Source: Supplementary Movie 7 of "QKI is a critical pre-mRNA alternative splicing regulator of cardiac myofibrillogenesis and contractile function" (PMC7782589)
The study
The authors delete QKI in human embryonic stem cells with CRISPR/Cas9, differentiate the cells into monolayer cardiomyocyte sheets, and examine their differentiation, structure and contraction. They also add back single QKI isoforms (QKI-5, QKI-6 or QKI-7) under a doxycycline-inducible promoter.

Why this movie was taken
It is the uninduced condition of the QKI-5 add-back experiment. The cells are QKI-deleted and carry the inducible QKI-5 construct, but no doxycycline was given. The sheet is at day 15 of differentiation. A companion movie shows the same kind of cells with doxycycline. The view is a single greyscale panel with black bars above and below; it looks like transmitted light with no fluorescent marker shown, but the paper does not state the imaging mode. No clock or scale bar is printed, and the frame interval and field size are not given. Many frames are repeats (about 97 of 236 are distinct).

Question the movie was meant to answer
Does the sheet show spontaneous movement without doxycycline, and if so, how strong is it and how is it distributed across the field in space and time?

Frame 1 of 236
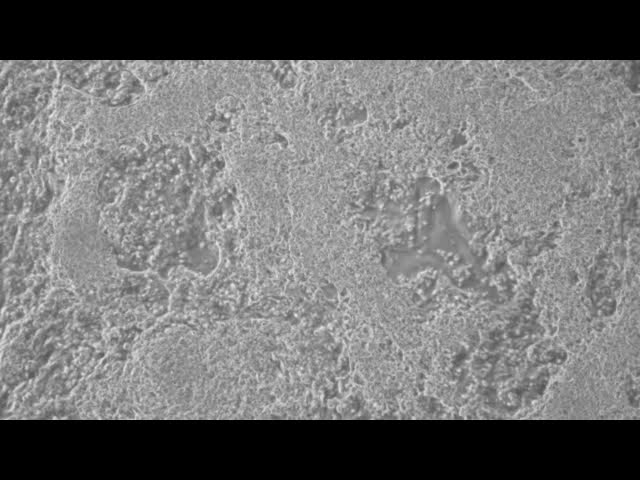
This is a monolayer of heart muscle cells made from human embryonic stem cells, at day 15, when such cultures normally beat on their own. In a working sheet, spontaneously depolarising cells fire, gap junctions pass the excitation on, and calcium entry triggers further release from the sarcoplasmic reticulum. Calcium then binds troponin, sarcomeres shorten, and adhesions carry the pull to neighbouring cells. QKI acts upstream of this machinery: it binds RNA, and its mainly nuclear isoform, QKI-5, regulates splicing, including, in other work, transcripts for sarcomere and cytoskeletal proteins. These cells lack endogenous QKI, and without doxycycline the QKI-5 transgene should be off, barring promoter leak. The movie therefore asks how much coordinated contraction survives without QKI.

The cells have formed broad, dense, finely granular expanses, continuous enough that force could in principle travel through them. Rougher areas of rounded, refractile cells, probably loosely attached or dying, interrupt the sheet, and a smooth area near the centre looks like nearly bare substrate. Taut-looking margins around some gaps suggest resting tension, but they do not demonstrate beating. Transmitted-light contrast cannot identify cardiomyocytes or resolve sarcomeres here, and one frame cannot tell a relaxed sheet from a contracting or silent one.

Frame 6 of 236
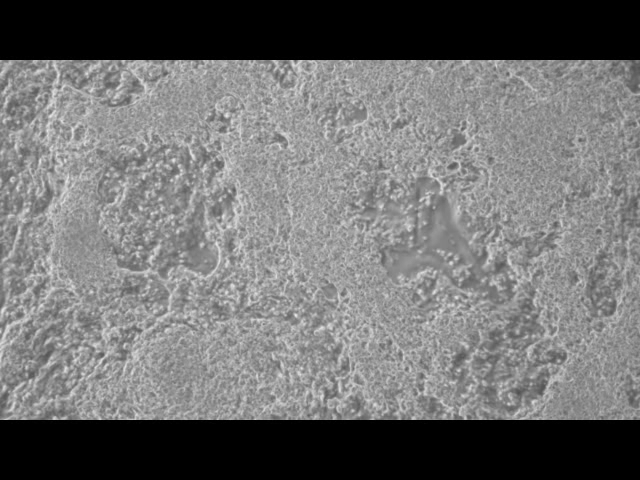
The sheet is relaxing from a contraction that was already under way when the movie opened. The dense bridge of cells between the two large gaps slides back toward the cell-filled gap by about 0.15% of the field width, and in the dense expanse beyond the bare area the ragged cluster on one side and the sheet opposite it move apart again. Cells parting like this, quickly and then more slowly, are what one expects as calcium is pumped back into stores and crossbridges release, although calcium is not reported here.

Relaxation is not simultaneous. The dense band on the outer side of the cell-filled gap has lost most of its displacement by the end, while the far side of the expanse has barely begun to let go. The bare substrate and the rounded cells in the gap stay put, so neither stage drift nor a focus change explains the movement. The shifts are tiny, so these cells generate little force, are held by firm adhesions, or both; one relaxation does not yet show a rhythm.

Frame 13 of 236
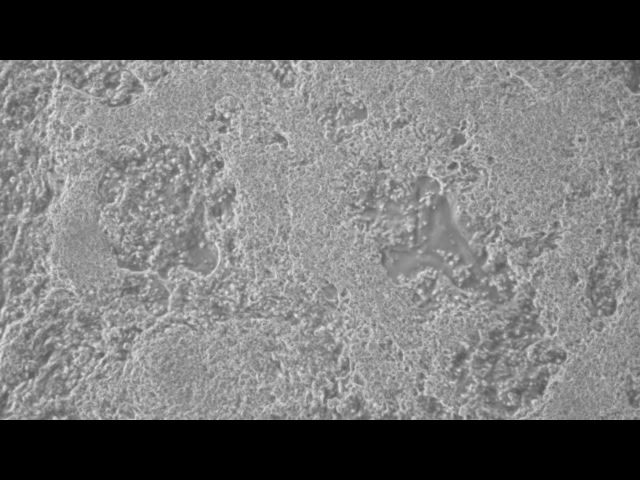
The sheet finishes relaxing and comes close to rest. The bridge between the gaps, the edge of the bare area and the dark pit in the dense expanse drift through the last part of their return, each by well under 0.2% of the field width, and the movement fades smoothly. The far side of the expanse, which let go last, now catches up.

This slow tail fits heart muscle cells lengthening passively as tension falls, with stretched neighbours and adhesions drawing them back to resting length. It is not a change in texture alone, because distinct landmarks move while the rounded cells lying on the bare area and in the large gap do not. At least part of this uninduced, QKI-deleted sheet therefore has working sarcomeres, though the movement is weak. Whether it fires rhythmically cannot be told from one relaxation.

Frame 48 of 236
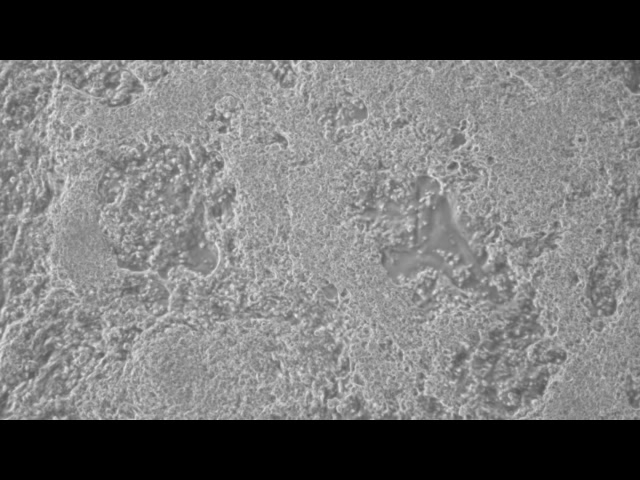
The sheet is at rest. The margin of the central bare area, the dark pit in the expanse beyond it, the small holes and the cells of the bridge hold their positions after the relaxation seen earlier, apart from a last slight settling. No local patch twitches while the rest stays still.

The stillness therefore looks like a relaxed interval following a contraction, not evidence that these cells cannot contract. With calcium presumably low and most crossbridges detached, the cells sit at the length set by their adhesions and neighbours. Such a long pause relative to the relaxation suggests that any pacemaking here is slow, but its real duration is unknown, and a second contraction is needed before speaking of a rhythm. Electrical or calcium activity too small to shorten the cells would also go unseen.

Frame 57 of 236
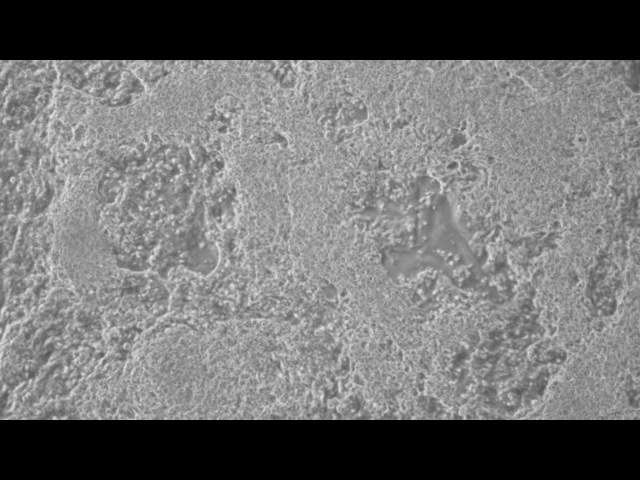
The sheet starts a contraction after its long rest. Over the last few frames the bridge cells pull away from the cell-filled gap toward the bare area, and they drag the thin curved margin of the gap slightly with them, as cells shortening deeper in the bridge would do. The dense band on the outer side of the gap and much of the expanse beyond the bare area begin to move at almost the same moment.

The far side of that expanse has not yet moved, so excitation or force development probably reaches it later. The rounded cells filling the gap and the dense area below it stay still; these may be non-contractile, poorly coupled or firmly held, and transmitted light cannot say which. The movement is small, about 0.15% of the field width in the bridge, yet it is directed and shared by neighbours, so it is a real but weak contraction.

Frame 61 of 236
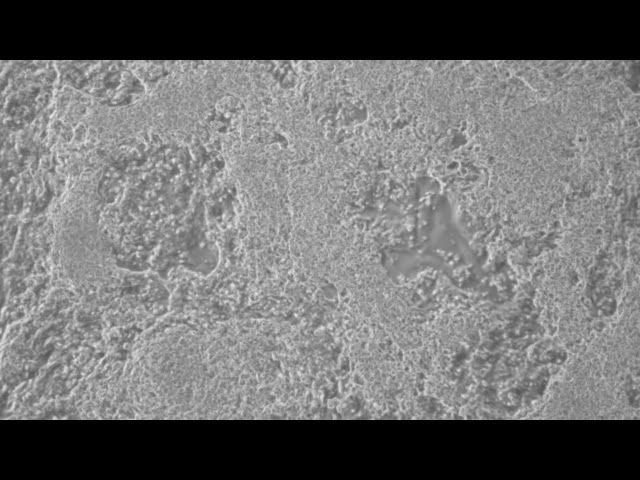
The contraction strengthens and widens. The bridge cells move farther from the cell-filled gap, and the thin edge where the dense expanse meets the bare area is pulled toward the expanse, so the changed shading there accompanies a real displacement. In the expanse, the dark pit moves inward and the ragged cluster on its border moves toward the interior, as if cells between these landmarks were shortening.

The far side of the expanse and the dense patch at the outer corner of the field join only now, several frames after the bridge. That order is compatible with excitation spreading through gap junctions, or with late regions being stretched by early ones; displacement alone cannot separate the two. The bare substrate and the rounded cells on it do not move, even when the whole image is redrawn by the video encoding, so the displacement belongs to the cells. It remains tiny, about 0.2% of the field width at most places.

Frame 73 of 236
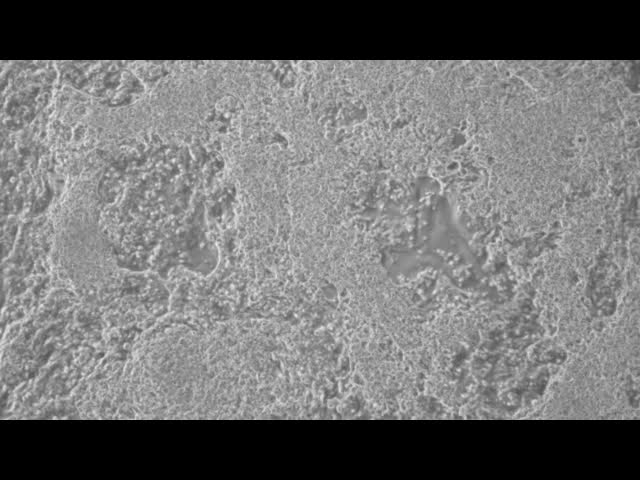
The sheet reaches the peak of its contraction near frame 67 and then relaxes. At the peak, cells in the dense expanse beyond the bare area converge from several sides: the dark pit, the ragged cluster and the sheet opposite all move toward its interior, bringing the last two about 2% closer together. In the bridge the cells beside the cell-filled gap are drawn away from it, so that flank is stretched while deeper cells shorten.

Relaxation is staggered. The dense band on the outer side of the gap drops back abruptly after frame 68, while the bridge falls over the next few frames and the far side of the expanse is still held. Regions that began early thus let go early, which points to a small delay across the sheet and not to independent rhythms. By the end about a third of the bridge's displacement remains. The movement stays near 0.3% of the field width at its largest, so the beat is weak, and the central rounded cells and the dense area below the gap take no visible part.

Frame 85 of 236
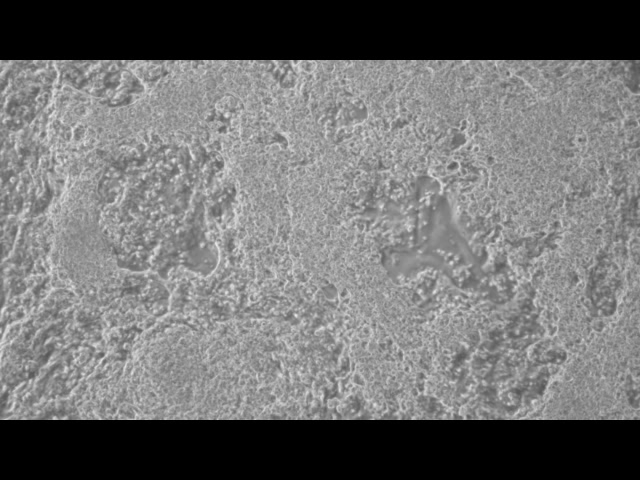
The sheet completes its relaxation. The bridge, the far side of the dense expanse and the ragged cluster beside it creep back through the last third of their displacement, and nearly all of it is gone by the end. The branching strand at the tip of the bare area is already at rest, and the rounded cells scattered over the bare area hold their spacing.

A fast release followed by this slower tail is what passive lengthening of weakly contracting cells would produce, as falling tension lets adhesions and stretched neighbours restore resting shape. Some of the apparent slowness may come from the encoding, which updates small movements late. The sheet returns to the same arrangement it had before the contraction, so this is reversible shortening, not cell migration or detachment. Whether excitation is also weak, or only the force it triggers, cannot be seen here.

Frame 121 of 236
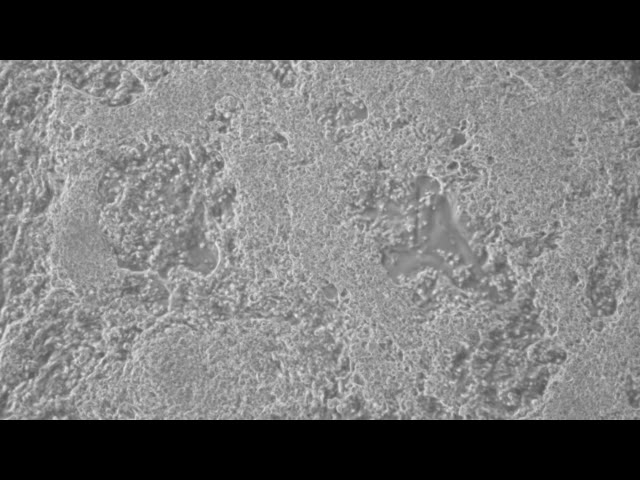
The sheet rests for most of this stretch and begins another contraction in its final frame. The bridge, the margins on both sides of it and the small holes between them hold their resting positions, then the bridge starts to pull away from the cell-filled gap, with the outer band of cells and the small holes at the tip of the bare area shifting in the same step.

This onset comes about 65 frames after the previous one, so the sheet appears to be paced and the quiet stretches are the relaxed intervals between beats. The same bridge and outer band lead again, while the far side of the expanse has not moved. A regular, repeatable start suggests that excitation, from within or outside this view, is fairly reliable even without induced QKI-5, and that the weakness lies more in how much the cells shorten. That last point is an inference, since neither voltage nor calcium is reported. The real duration of the interval is unknown.

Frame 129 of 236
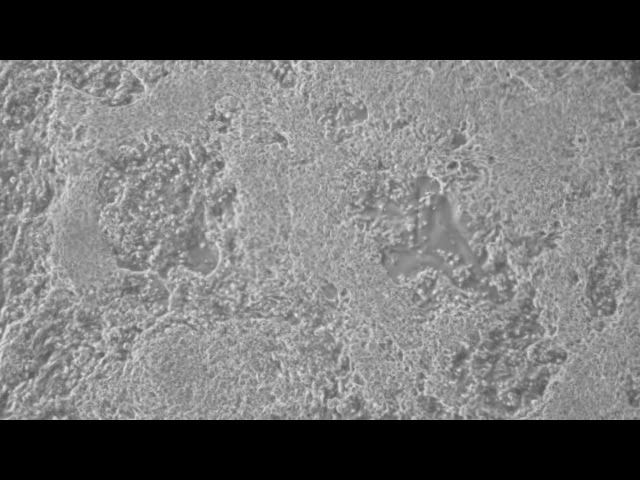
The sheet contracts again, rapidly and then more slowly. The bridge cells move away from the cell-filled gap, the curved margin bordering the gap follows them by a smaller amount, and the dark pit, ragged cluster and opposite sheet move toward the interior of the dense expanse. These are the same directions as in the previous contraction, so the same groups of cells probably act as the contractile regions each time.

The outer band and the bridge are well advanced within the first step, whereas the far side of the expanse starts only after several frames. The rounded cells in the gap and the strand below it stay in place. The dense cells also look smoother as they move, because the encoding spends its detail on the motion, so texture should not be read as cell thickening. The amplitude is still only about 0.2% of the field width, consistent with weak shortening or with strong resistance from adhesions.

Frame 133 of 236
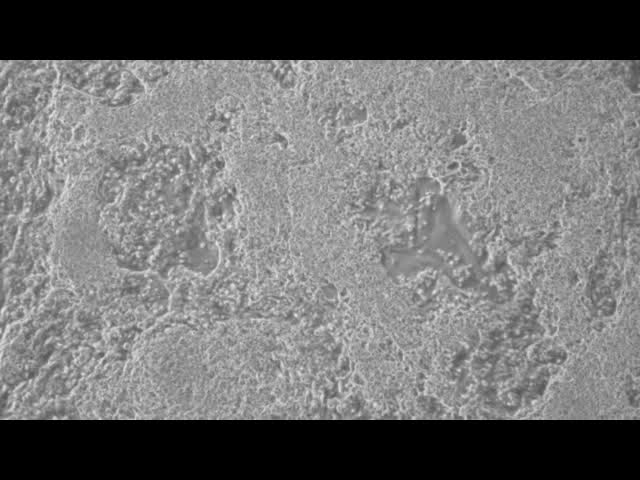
The sheet passes the peak of this contraction near frame 132, about 65 frames after the previous peak, and its regions fall out of step as it does. The dense band and patch on the outer side of the cell-filled gap drop back sharply in the last frame, while the bridge and the dark pit in the expanse remain displaced and the far side of the expanse is still moving inward.

So one end of the field is lengthening while the other is still shortening or being pulled. A travelling excitation with a delay of a few frames could produce this, as could regional differences in how long calcium stays high or how stiff the surroundings are. The small holes near the tip of the bare area also return early, probably because the pulls on them are changing balance. The fine grain returns in the last step through an encoding refresh, but the landmarks in that fresh image remain displaced while bare substrate does not, so the contraction is not an artefact of compression.

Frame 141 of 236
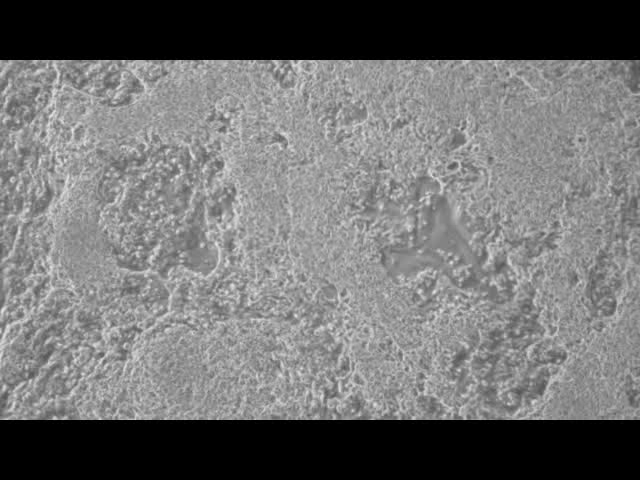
The sheet relaxes. In the dense expanse beyond the bare area, the dark pit moves back out and the ragged cluster below returns toward its resting place, so the cells between them are lengthening. The ring-shaped hole, pulled only slightly, is already nearly at rest. Across the bridge the cells slide back toward the cell-filled gap, losing about three quarters of their displacement.

The early-moving outer band is ahead in this return, and the far side of the expanse, which was still contracted at the start, catches up later. By the end the differences between regions are small, so each returns fully before any new excitation arrives. The sequence repeats that of the earlier beat, which argues for one shared rhythm with regional delay, not for independently beating patches. The smoothing of the fine grain coincides with this movement and is an encoding effect; the sharper landmarks carry the evidence.

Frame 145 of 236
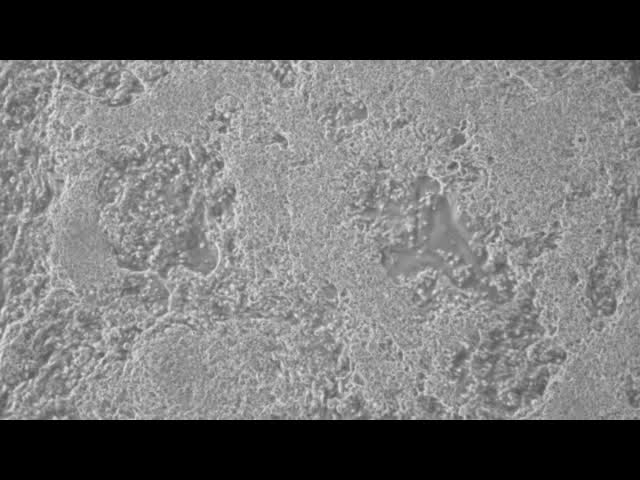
The sheet reaches the slow end of its relaxation. The bridge cells and the far side of the dense expanse move back through most of their small remaining displacement, while the ring-shaped hole and the tip of the bare area are essentially at rest. No cell group starts a new pull.

Part of this return appears in one step with an encoding refresh, so its apparent suddenness says nothing about how quickly crossbridges detach; the refresh probably shows relaxation that had already taken place. What matters is that the cells again settle toward their previous resting arrangement. The contraction was therefore reversible and left no lasting tear or rearrangement, and the weak beat does not visibly strain the margins of the gaps.

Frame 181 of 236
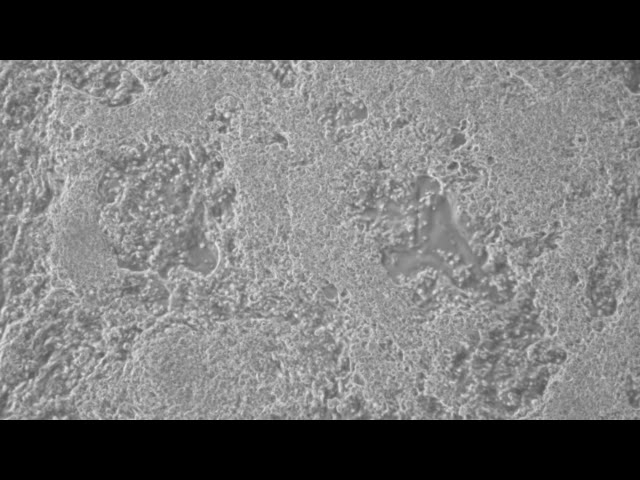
The sheet rests between contractions. After a last slight settling, the curved margin of the cell-filled gap, the forked strand below it, the dark cleft and the oval hole of the bridge hold their positions, and no region twitches alone.

This long rest is again as quiet as the earlier one, so there are no extra beats and no local flutter in the sampled field. That argues against many independent pacemakers, which would make patches move at scattered times; one slow pacemaker, or a source outside the view that captures the sheet, is more likely. Poorly contracting cells could still fire without moving. The quiet therefore reports mechanical diastole, not failed excitation, and attributing the low force to QKI loss needs the induced companion.

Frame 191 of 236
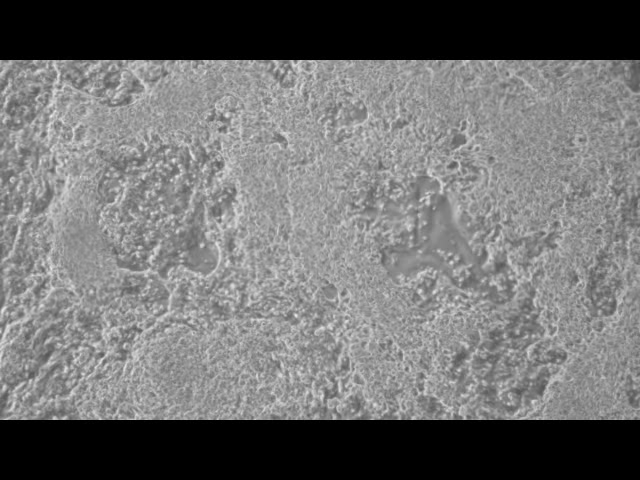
The sheet rests until about frame 187 and then contracts once more. The bridge and the dense band on the outer side of the cell-filled gap move first, and the expanse beyond the bare area follows closely, while its far side has not yet moved. The dense patch flanking the gap shifts too, though less than the bridge, and the border it shares with the rounded cells hardly moves.

The onset comes about 66 frames after the last one, so the rhythm is regular. The leading regions are the same, which makes chance local twitching unlikely and supports a repeatable path of activation or a stable difference in how soon each region can shorten. The rounded cells inside the gap do not follow, suggesting they are mechanically uncoupled from the sheet. The patch looks smoother as it moves, but that comes from the encoding; its displacement is the better sign of contraction.

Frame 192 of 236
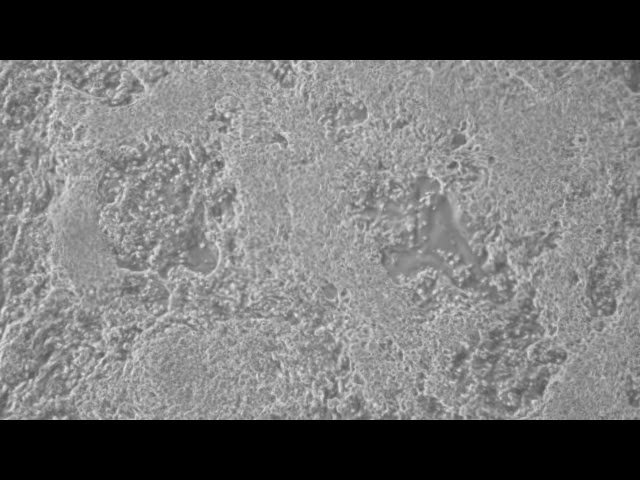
The contraction gains strength in this single step, and the far side of the dense expanse joins it. The bridge and the outer band of cells move a little farther, the ragged cluster advances toward the interior of the expanse, and the far side shifts for the first time, about four frames after the bridge began. The dense patch beside the cell-filled gap also moves slightly farther, so it takes part in a sheet-wide contraction and is not an isolated twitch.

The delay at the far side repeats the earlier beats. It could reflect conduction through poorly coupled cells or a slower local rise of force. The patch's smoother, fuller look is weaker evidence, because encoding softens moving texture; its displacement, about a third of the bridge's, is what shows it is being shortened or pulled. The rounded cells within the gap still do not follow.

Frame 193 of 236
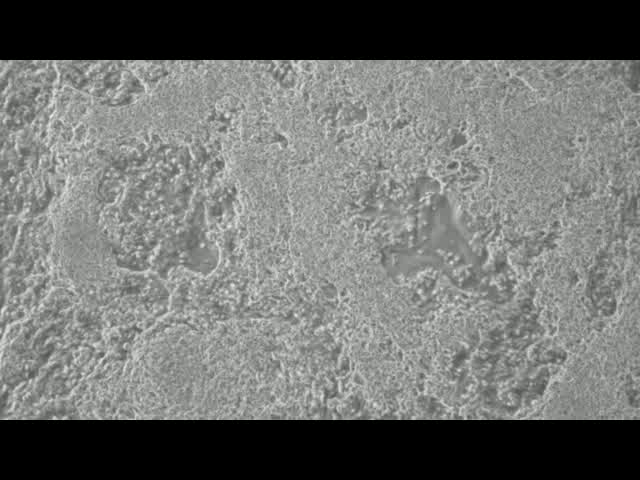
The sheet stays contracted and the late regions pull harder. The far side of the dense expanse and the patch at the outer corner of the field move on, while the outer band beside the cell-filled gap has stopped advancing. The sheet therefore has early and late zones within one beat, with the bridge between them near its full displacement.

The whole image is redrawn in this step, which gives a useful test. In the fresh image the bridge cells, the dark pit and the ragged cluster remain away from their resting places, while the bare substrate and rounded cells have not moved. Encoding changes the grain but cannot account for landmarks shifted in such a consistent way, so this is cell contraction. Its size stays small, which fits limited force from these uninduced, QKI-deleted cells, although stiff adhesion could contribute.

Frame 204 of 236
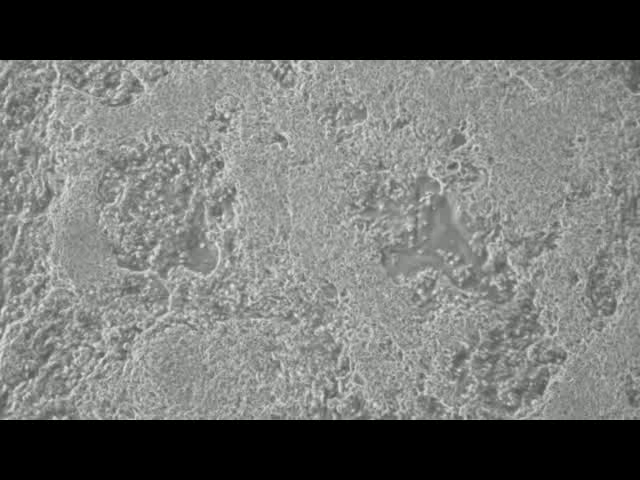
The sheet reaches peak contraction near frame 198, about 66 frames after the previous peak, and then relaxes. At the peak the cells of the dense expanse beyond the bare area converge again: the dark pit and the ragged cluster move inward, the sheet opposite moves toward them, and the sloping edge of the bare area is drawn along. The dense patch beside the cell-filled gap is displaced too, so its movement recurs with each beat.

The outer band lets go first, falling by half while the bridge and the far side of the expanse are still largely held, and those follow over the next few frames. By the end less than half of the bridge's displacement is left. The repeated order makes a fixed regional delay likely; whether it arises from slow conduction, longer calcium transients or passive pulling cannot be told from displacement alone.

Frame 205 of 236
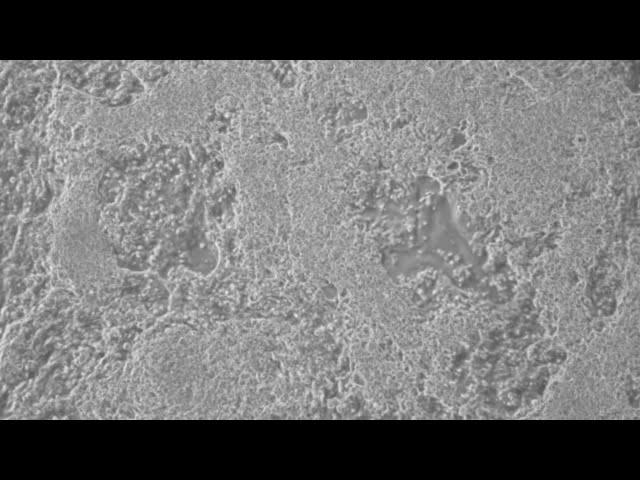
The sheet relaxes further in this single step. The bridge cells, the outer band and especially the far side of the dense expanse lie closer to their resting positions than a frame earlier, while the oval hole and the dark cleft, which are hardly pulled in any beat, barely shift.

The fine grain also sharpens everywhere, so an encoding refresh is at work, and it probably reveals at once a relaxation that had been accumulating. The step therefore cannot be used to time how fast the cells lengthen. It does show that all the regions return together toward rest, with no cell group holding a contracture or starting a separate twitch. Nearly still landmarks inside the bridge also show how uneven the shortening is: some cells are pulled along while others nearby hardly move.

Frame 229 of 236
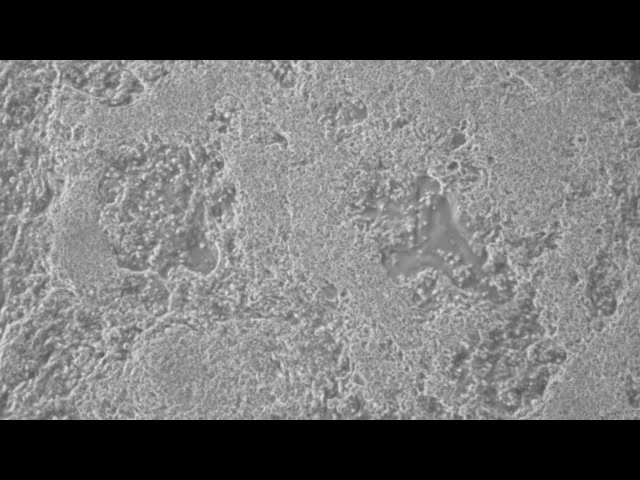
The sheet settles back to rest. The faint seam within the dense bridge returns through the last of its displacement, the curved margin of the cell-filled gap and the far side of the dense expanse do the same, and then all hold still.

The sheet has now gone through four contractions, the first already under way at the start, with successive onsets 65 to 66 frames apart and the same resting arrangement recovered after each. That regularity indicates reliable pacing, whether the source lies inside or outside the view. Each beat was weak and uneven: the bridge, the outer band and the dense expanse beyond the bare area moved, whereas the dense area below the gap and the rounded cells hardly did. Within each beat the outer band led and the far side of the expanse lagged by several frames. Limited force, scarce cardiomyocytes, poor coupling or firm adhesion could each explain the weakness; sarcomeres and calcium are not visible here.

